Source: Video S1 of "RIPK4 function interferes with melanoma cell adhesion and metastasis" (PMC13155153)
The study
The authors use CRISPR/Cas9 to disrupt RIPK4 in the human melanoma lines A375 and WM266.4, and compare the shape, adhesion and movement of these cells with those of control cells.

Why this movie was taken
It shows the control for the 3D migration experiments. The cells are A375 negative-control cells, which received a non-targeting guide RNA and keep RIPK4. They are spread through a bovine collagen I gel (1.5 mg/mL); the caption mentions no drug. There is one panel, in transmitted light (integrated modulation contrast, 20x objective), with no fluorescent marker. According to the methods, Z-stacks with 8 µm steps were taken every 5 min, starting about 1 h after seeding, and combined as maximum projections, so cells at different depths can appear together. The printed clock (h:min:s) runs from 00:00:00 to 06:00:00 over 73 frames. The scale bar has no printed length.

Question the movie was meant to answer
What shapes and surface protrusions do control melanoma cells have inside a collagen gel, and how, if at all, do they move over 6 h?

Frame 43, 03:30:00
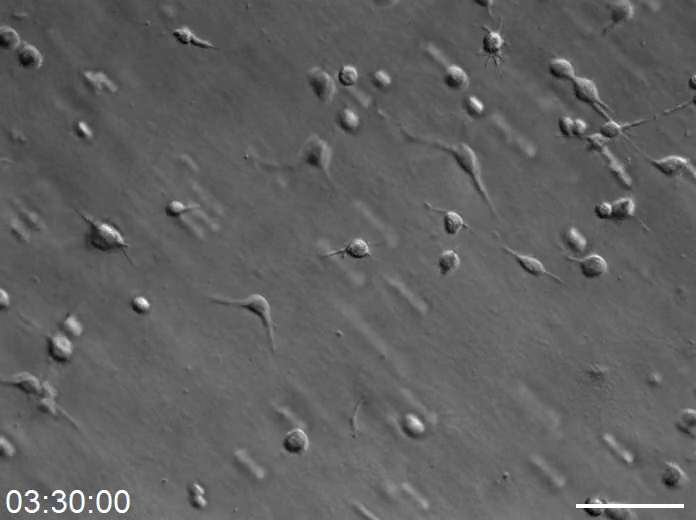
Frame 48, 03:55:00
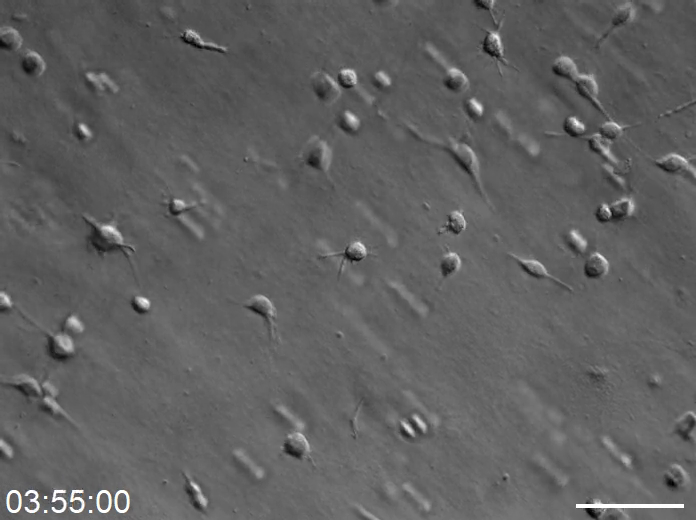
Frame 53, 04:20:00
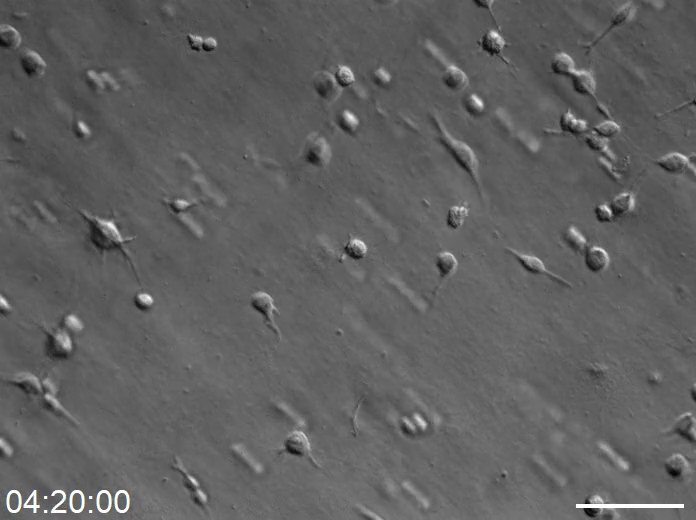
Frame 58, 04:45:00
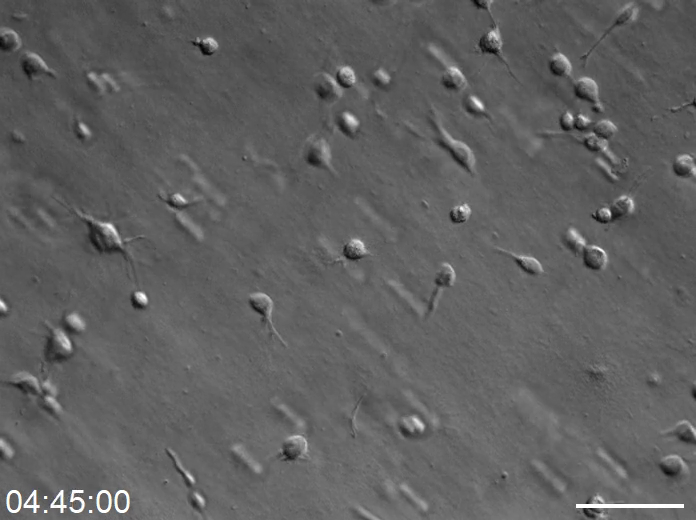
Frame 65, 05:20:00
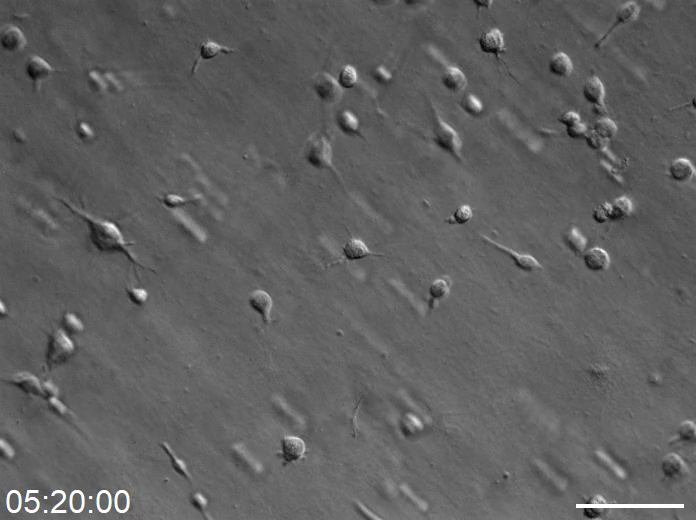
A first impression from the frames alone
Stepwise relocation through an hourglass stage: most of the cell mass transfers into the leading process. Seen: the top-left cell becomes two touching bodies at 04:05-04:20, then one body at the former front position by 04:35 with a small knob behind. The lower round neighbour holds an anchored arm, is pinched into two lobes along it at 05:05, and is one body farther on by 05:10-05:15 with a faint remnant. Neither rounds up first as the dividing cells do, and neither leaves two lasting daughters. Inference: nucleus and cytoplasm are forced through a tight collagen pore into a preformed process, in a burst after a long hold. The two pinches last very differently (about 25 min against under 10 min), which could reflect pore size or contractile force.

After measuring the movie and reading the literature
Two melanoma cells hop through a pinched waist
Two melanoma cells in a collagen gel each push out an arm, become pinched into two lobes, and then shift most of their visible body into the front lobe within 5-10 minutes; this resembles known stop-and-go squeezing through tight gaps, but neither a gap nor a nucleus can be seen in this movie.

The cause the first reader proposed, a nucleus forced through a tight collagen pore, cannot be tested here: the movie has no nuclear label, no visible fibres and, by the supplement, shows one slice. The only pore test available went against a rigid pore in both cells, because the neck moved rearward by about 6-7 px.

The events themselves are real, in 2 of 2 named cells. The top-left cell carries an arm for about two hours; its base swells while the far tip shortens into it, giving two touching lobes that persist through frame 55. At 56-57 the rear edge comes forward by about 10 px while the front edge stays put, leaving a small knob. The lower neighbour grows a thick arm, its body front holds at one place through 58-61, a second lobe appears in frame 62, and at 63 the body is farther along with a faint rim behind. Body-centre jumps are about 10 and 14 px in 5 min, roughly 5-6.5 um. Brightness and drift do not explain this.

Of seven arm-bearing control cells inspected, two do this clearly, one weakly, and four not at all. The knockout movie has two probable cases. These are hand-picked, so no rate or RIPK4 effect can be claimed.

The sequence fits stop-and-go movement past a soft constriction, which I put at about 50%. A held leading face, which such a constriction predicts, is measured in only one of two cells. In the other, the rear first slipped back by 2-3 px and the front lobe was partly filled from the arm. A waist made by the cell's own cortex fits those points and gets about 38%. Division, overlap and death are unlikely because each cell stays one continuous, active cell. The difference in waist duration rests on one cell each.

The source text and the two 3D figures I could open (Figs 6 and 7) do not report the event; the images of Figs S4 and S5 could not be opened. The nearest paper opened, PMC6627020, already shows fibrosarcoma cells in collagen alternating slow nuclear deformation with fast steps of about half a nuclear diameter. What remains is a clear unlabelled example in two A375 cells, in which the whole visible body becomes two-lobed. Nuclear and collagen imaging at about 30 s intervals would decide between an external gap and a self-made waist.

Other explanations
1) Self-made waist: cortical contraction ring, or a bleb-like front lobe filling without a gap. For: neck moves in 2 of 2 cells, smooth round front lobe, blebs at 42-46, arm tip and rear both moving toward the middle at 51-52 and 55-57. Against: the lower cell's face holds at one place. About 38%.
2) Division or failed division. Against: arm present throughout and one body left in 2 of 2 cells, no swelling just before; divisions in these movies leave two lasting cells. No nuclear label, so not excluded. About 5%.
3) Overlap of two cells or change of depth. Against: continuous frame-by-frame in 2 of 2, no second cell leaves. Depth change may explain part of the area fall. About 6% as the whole account.
4) Apoptotic fragmentation. Against: the top-left cell grows new arms at 61-73. About 1%.
The 25 min against under 10 min difference rests on one cell each and cannot be tied to pore size or force.

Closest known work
PMC6627020 (opened) is nearest: HT1080 fibrosarcoma cells in 3D collagen and microdevices; delay and nuclear deformation, then rapid forward pushing and rounding; 0.87 vs 0.15 um/min, about half a nuclear diameter per step. Same: stop, shift, rounding, similar speed. Differs: nuclei labelled and pore sizes known there, and the cell body stayed elongated; here unlabelled A375 cells whose whole visible body becomes two lobes, then rounds in front. What is left as new is only this whole-cell two-lobed appearance in two A375 cells.
PMC11338266 (opened): protrusion crosses a hydrogel channel and widens, then the cell body follows; engineered channel.
PMC8423822 (opened): A375-M2 melanoma in microchannels with mixed mesenchymal and bleb features; no hourglass step in the passages read.
PMC9859759 (opened): melanoma nuclear adaptation in constrained migration; no matching sequence in the passages read.
PMC7480866 (abstract only): push-pull and rear-squeezing model.

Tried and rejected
Automatic tracking to ask how rare a 10-14 px jump is: the largest steps include back-and-forth switches between neighbouring peaks, so no rarity is claimed. The fixed-neck test failed to support a rigid pore in 2 of 2 cells. Mask necks (17 px against lobes of 19-20 px) are too smoothed to give a pore size. In the lower cell the mask merged with an out-of-focus streak at 56-67, so its areas and lobe fractions were dropped. My earlier statement that the rear kept advancing during the whole stall was too strong: the rear edge is at 24-24.5 px throughout 59-61.

